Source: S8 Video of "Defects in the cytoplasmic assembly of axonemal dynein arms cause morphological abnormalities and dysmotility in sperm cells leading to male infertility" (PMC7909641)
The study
The authors examine sperm and airway cilia from men with primary ciliary dyskinesia, an inherited disease of motile cilia, who carry mutations in genes for factors that help assemble dynein motor complexes in the cytoplasm. They use high-speed video, immunofluorescence and electron microscopy, and compare with healthy controls.

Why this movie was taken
It is part of the sperm motility assessment, one of a set with a healthy control (S7 Video) and other affected men. It shows liquefied human ejaculate from individual OP-6 II5, homozygous for the DNAAF7 (ZMYND10) missense variant c.47T>G, p.Val16Gly. Single panel, transmitted light in greyscale, with no fluorescent marker described. The methods give an inverted Nikon Eclipse Ti microscope with a Basler camera, 20x or 40x magnification, 37°C; which magnification was used here is not stated. The file has 65 frames; frame interval, playback speed and scale are not stated, and no clock or scale bar is visible in the supplied frames.

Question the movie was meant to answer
Do the sperm flagella of this man move, and if so, how?

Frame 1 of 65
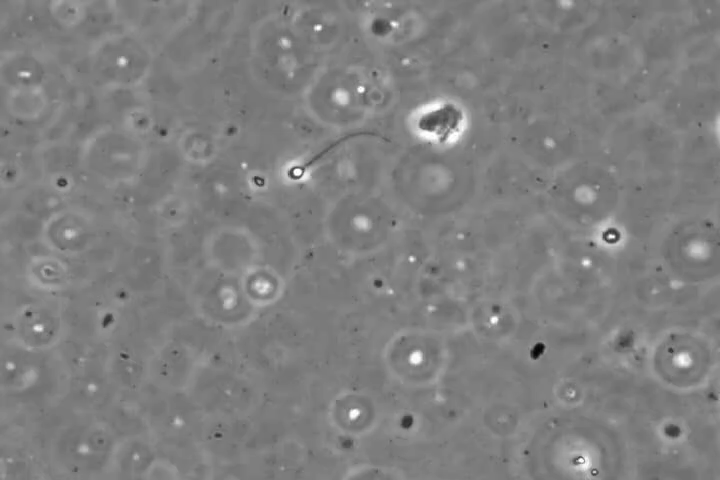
The system is a human spermatozoon, which swims when its flagellum passes bends from neck to tip. Inside the flagellum runs the axoneme, nine doublet microtubules around a central pair. Outer and inner dynein arms on each doublet use ATP to walk along the neighbouring doublet, and alternating activity on opposite sides turns that sliding into a beat.

The arms have to be built first. From other work, ZMYND10 (DNAAF7) acts with chaperones in the cytoplasm to stabilise dynein heavy chains, so its loss leaves cilia short of both outer and inner arms. Developing spermatids probably need the same step before the arms are loaded into the axoneme. The movie tests whether this man's p.Val16Gly variant leaves his flagella able to beat.

Now, one spermatozoon is clearly recognisable in the liquefied ejaculate: a compact, refractile head carries a long tail that is drawn out rather than coiled or a stump, so a flagellum was assembled despite the variant. The tail holds one shallow arc instead of several alternating bends. That shape would suit a passive, dynein-poor axoneme, but a beating tail can also pass through it, so one frame cannot decide. The surrounding round bodies may be other cells or debris; most show no tail and lie out of focus.

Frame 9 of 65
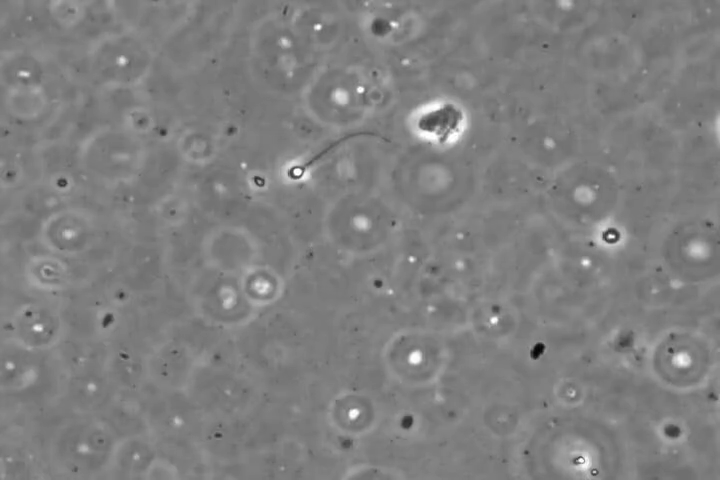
The flagellum does not beat over this interval. The tail keeps the same shallow arc from neck to tip, no bend forms or travels along it, and the head neither advances nor swings from side to side as it would in reaction to a beating tail. This weakens the earlier possibility that the arc was a passing phase of a beat, and favours a fixed shape held by the passive stiffness of the axoneme and its surrounding fibres.

Too few working dynein arms to slide the doublets would explain this, and fits a failure of ZMYND10-dependent assembly, but the arms themselves cannot be seen here. A dead or ATP-depleted sperm would look the same, and a brief pause remains possible because the interval's real duration is unknown. Sticking of the head alone would stop swimming but should leave the tail free to beat.

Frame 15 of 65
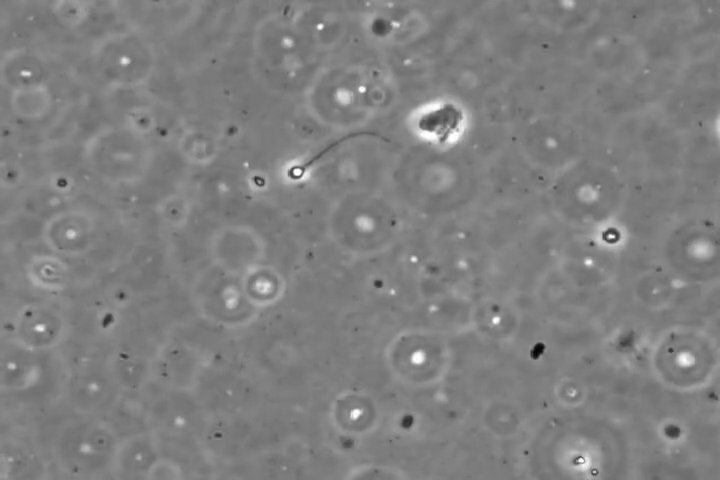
The flagellum still generates no bend. Its single arc is the same at the neck, along the tail and at the tip in every frame, and the head does not rock, so no dynein-driven sliding is visible.

The surrounding fluid is moving slightly: the out-of-focus round bodies creep together in one direction, by a small fraction of their own width, from about frame 11 on. A shift shared by all of them is passive flow, not swimming. It also shows that the recording is live, so the still tail is a real finding.

The sperm does not follow that shift, so it probably rests on or sticks to the glass, below or above the moving layer. This qualifies the earlier remark about sticking: if the tail adheres along its length as well as the head, adhesion could help hold it still. Dynein loss remains the favoured explanation given the genotype, but one sperm cannot separate it from death or adhesion.

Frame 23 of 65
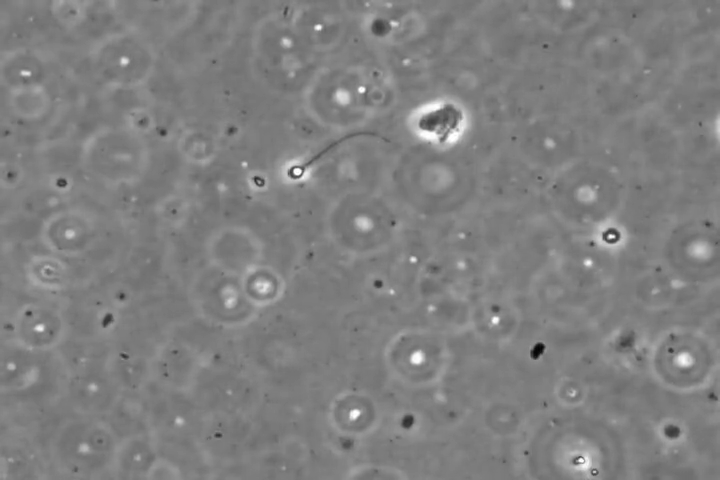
The flagellum remains inactive: its single arc keeps the same curvature from neck to tip, with no twitch at the neck or flicker of the tip, and the head stays in place. This movie therefore shows not even a weak, partial beat. In airway cilia from other work, losing only outer arms often leaves some residual movement, whereas losing both arm sets usually stops it. In mice lacking ZMYND10 most sperm were likewise completely immotile, with a rare cell making aberrant movements (PMC6044906). Complete stillness here suits the double loss expected when ZMYND10 fails, though death or adhesion would also give it.

The out-of-focus bodies edge one way until about frame 18 and then back by frame 23, a slight passive sway of the fluid. The tail does not bend with this sway, probably because it lies against the glass, where fluid hardly moves, or adheres to it.

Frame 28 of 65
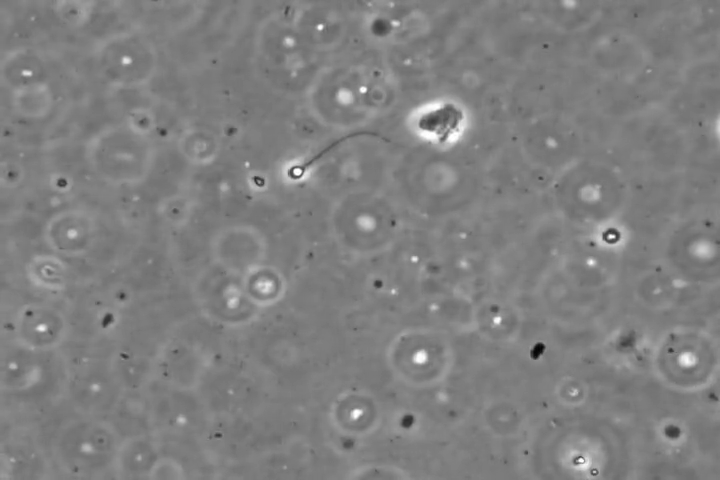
The flagellum still produces no bend. Its arc is unchanged from neck to tip, and the head neither rocks nor advances, so dynein-driven sliding remains undetectable in this cell.

The fluid does move again. The out-of-focus bodies shift together by a few percent of their width, mostly late in the interval and in one direction, which is passive flow rather than swimming. The sperm does not join in, and neither do the sharply focused clump and the small refractile body nearby. These share the sperm's focal plane, so that plane probably lies at the glass, where objects stick or the fluid is nearly still. This supports the earlier idea that the sperm rests on or adheres to the surface.

Surface contact explains why the cell is not carried along, but a working axoneme would usually still bend any unattached length of tail. Dynein-arm loss therefore remains the likeliest cause given the genotype, though death or adhesion along the whole tail is not excluded.

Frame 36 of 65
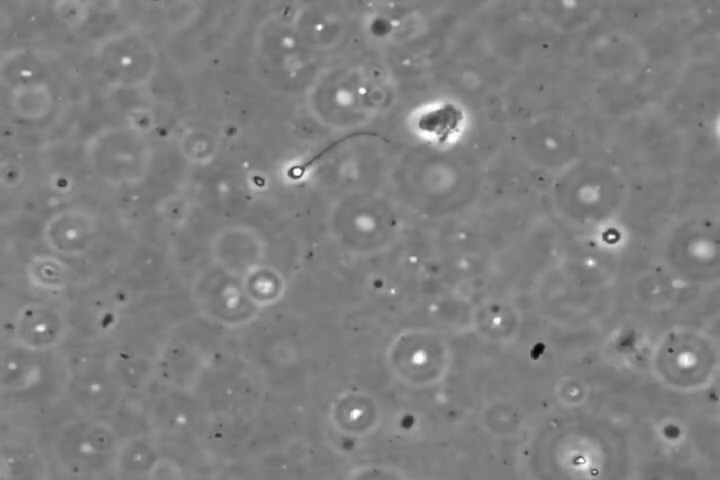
The flagellum remains inactive: its arc is the same from neck to tip and the head does not rock, so past the movie's midpoint there is still no sign of dynein-driven sliding. A brief pause between beats becomes less likely with each interval, although the unknown frame rate means it cannot be timed.

The fluid sways rather than flows. The out-of-focus bodies edge one way until about frame 33, then shift back together slightly past where they began, by a few percent of their width. The one-way shift in the previous interval was therefore probably one leg of this passive sway. Stage movement would carry the sperm too, but it stays put, which again suggests that it rests on or sticks to the glass.

The tail's failure to flex in the sway says little about its stiffness, because fluid barely moves at the glass. Dynein-arm loss remains the likeliest explanation given the genotype, with death or adhesion along the tail still possible.

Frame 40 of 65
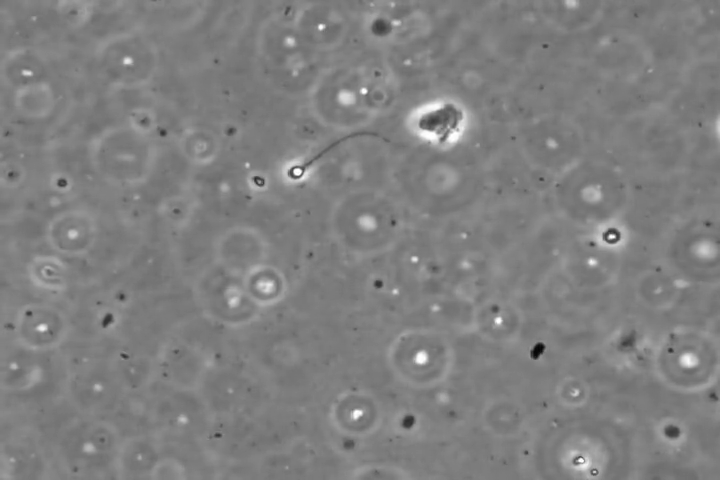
The flagellum still does not beat: its single arc stays fixed from neck to tip and the head does not rock, so no dynein-driven sliding shows. The out-of-focus bodies start another small shared shift, mostly after frame 38 and back toward the direction of their earlier excursion, so the fluid is still swaying passively while the sperm stays put at its own level.

The shape of the arc adds a weak clue. In sperm from other species, sudden ATP loss can lock attached dyneins in rigor and freeze the alternating bends of a beat. This tail has one shallow curve and no alternating bends, which looks more like an axoneme resting passively, as expected if few arms were loaded. It does not exclude death, since a sperm that loses ATP slowly can also relax, and adhesion to the glass could hold the curve. Dynein-arm loss remains an inference from the genotype.

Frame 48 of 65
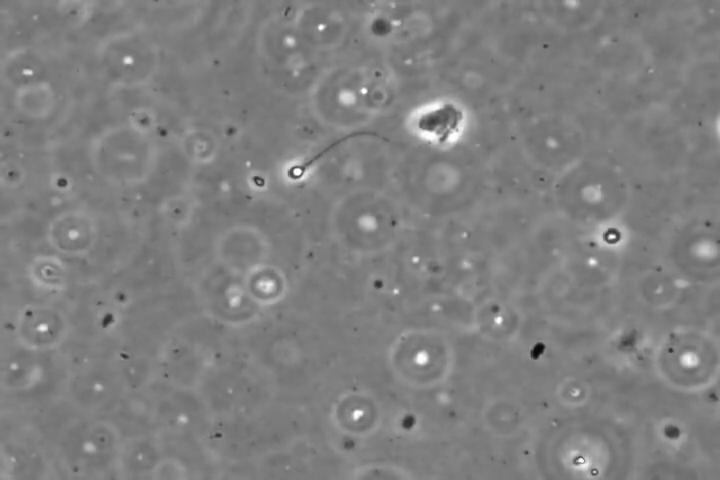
The flagellum remains inactive: its single arc holds from neck to tip and the head neither rocks nor advances, so dynein-driven sliding is still undetectable in this cell.

The fluid makes another small excursion. The out-of-focus bodies edge one way until about frame 44, then come only about two-thirds of the way back by frame 48, while the sperm stays in place. This repeats the passive sway seen earlier, apparently on top of a slow net creep, and fits a cell resting on or stuck to the glass.

The way they move adds something about the rest of the sample. A beating flagellum would stir its surroundings locally, pushing neighbours in different directions, and a swimming cell would cross the field. The visible bodies instead shift together, so there is no sign of an active sperm nearby, even out of focus. With so few recognisable sperm, this says little about the whole ejaculate. Dynein-arm loss remains an inference from the genotype; a vitality stain would be needed to exclude death.

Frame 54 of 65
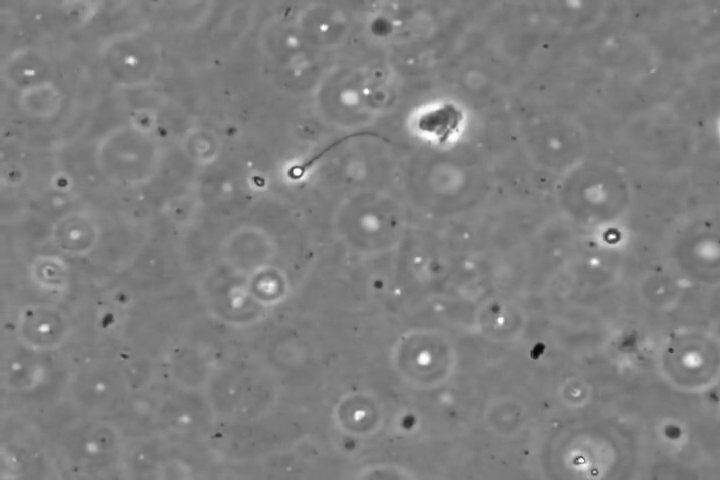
The flagellum still passes no bend: its single arc and the head's position are unchanged through frame 54, so no dynein-driven sliding is visible. The out-of-focus bodies turn round at about frame 49, then shift together by a few percent of their width, past the farthest point of the previous swing. The sperm stays put, so this is another leg of the passive sway, carried along by the slow net creep of the fluid, rather than swimming.

The tail's form adds a limit to the dynein-loss explanation. In other men, mutations in DNAH1, an inner-arm heavy chain, often leave tails short, coiled or irregular. This tail is drawn out and smooth, so the variant has not grossly disrupted flagellum building in this cell. Failed ZMYND10-dependent assembly may therefore remove the motors needed for beating while sparing the microtubule scaffold. Mice lacking ZMYND10 are a precedent: mature sperm still form, but their tails lack outer- and inner-arm subunits (PMC6044906). Whether the same holds here remains a guess, because transmitted light cannot show the arms and one sperm cannot represent the sample.

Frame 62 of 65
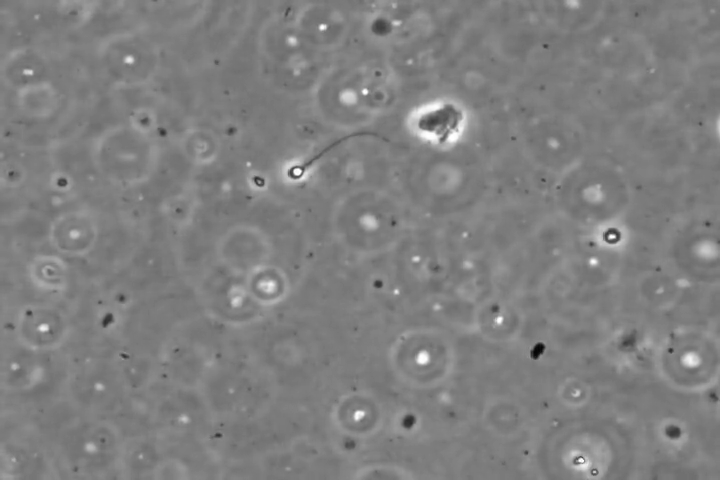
The flagellum stays inactive to nearly the end of the movie: no bend starts at the neck or travels along the tail, the arc is unchanged and the head does not rock. For this one cell, the movie's answer is that the flagellum does not visibly move.

The out-of-focus bodies go on a little farther until about frame 56, then shift back together by a few percent of their width until about frame 61, continuing the passive sway, while the sperm stays in place.

The stillness of the tail tip does not by itself prove adhesion. In other sperm, the microtubules and surrounding fibres make even a relaxed flagellum so stiff that thermal motion bends it very little, so an unpowered tail could look this still whether free or stuck. Missing dynein arms after failed ZMYND10-dependent assembly remains the likeliest cause given the genotype. Proving it would need arm staining or electron microscopy, plus a vitality test to exclude death.

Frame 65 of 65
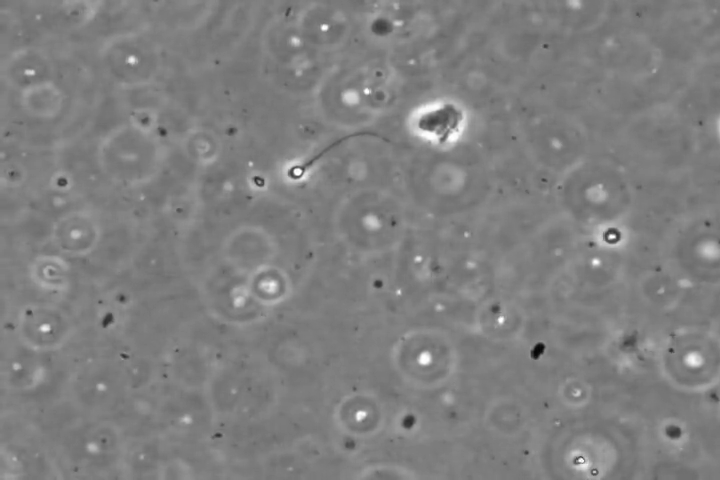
The flagellum stays inactive to the last frame. Its single arc is the same from neck to tip and the head neither rocks nor advances, while the out-of-focus bodies make one more small shared shift past it, so the fluid is still moving passively around a motionless cell.

Healthy human sperm typically beat about ten to twenty times a second at 37°C. At ordinary camera rates, 65 frames would span many beats, and a working tail would show different shapes from frame to frame. Even at a few hundred frames a second they would cover at least one or two beats, so a missed beat is unlikely, although a longer pause cannot be ruled out.

The movie therefore shows an immotile flagellum in the one clearly recognisable sperm. Too few dynein arms after failed ZMYND10-dependent assembly is the likeliest reason given the genotype, but the movie cannot show the arms, exclude death or adhesion, or tell how many of this man's sperm are affected.

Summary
A human sperm swims when dynein arms, powered by ATP, slide the axoneme's doublet microtubules and bends travel down the flagellum. ZMYND10 helps assemble those arms in the cytoplasm. In this man's sample, the one clearly recognisable sperm built an extended tail but never visibly beat it: the tail keeps the same single shallow arc, and the head neither rocks nor advances, from frame 1 to frame 65.

The fluid did move. The out-of-focus bodies sway to and fro together about every 13 frames, and each swing ends a little farther along, so the sway rides on a slow net drift spread over most of the movie. By frame 65 they lie roughly a seventh of a large body's width from where they began. Bodies all across the field sway in step, which points to passive motion of the whole fluid layer, not to a beating cell. The sperm does not join it, so it probably rests on or sticks to the glass. Poor dynein arm assembly is the likeliest explanation given the genotype, but the arms are not visible, and death, ATP depletion or adhesion remain possible.

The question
Partly answered. For the one recognisable sperm the result is clear: its flagellum does not visibly move, with no beat, twitch or tip flicker. Frames 1, 23, 36, 54 and 65 show the same tail curve and head position, while the neighbouring bodies move, so the recording is live. There is therefore no movement pattern to describe. In the healthy control (S7 Video) tails change shape within one or two frames, and a sperm whose head stays in one place for more than 40 frames keeps passing bends along its tail. Sticking by the head alone would therefore not explain this still tail.

For the man as a whole the answer is limited, because one cell cannot give the immotile fraction. The unknown frame interval leaves a long pause possible. The movie also does not show that the variant caused the immotility; that needs more sperm, a vitality test, and staining or electron microscopy of the arms.

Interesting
1. The sharply visible tail is only about six to seven times as long as the head, whereas a normal human tail is roughly ten times or more. It probably is not truly short: a fainter, thinner line seems to continue past the sharp part, toward the clump, so the tip likely leaves focus, and halo enlarges the head. Confidence that the flagellum is shortened is very low. Measure many tubulin-stained sperm against controls.

2. Recognisable sperm are few among many round bodies. This could mean a low sperm count, or shed immature germ cells or leukocytes, but many bodies may be droplets, debris or sperm heads too far out of focus to show a tail. Confidence is low, and dilution is unknown. Count sperm, and use Papanicolaou and peroxidase staining to identify round cells.

3. The sperm stays put while the fluid moves, as do the sharply focused clump and refractile body beside it, whereas out-of-focus bodies move by differing amounts, as expected if they float at different heights above still glass. Surface attachment is moderately likely; whether the tail itself sticks is unknown. Gentle flow over non-stick glass would test this. If a freed, living sperm stays still, adding ATP to demembranated sperm would help separate missing motor activity from lack of fuel.

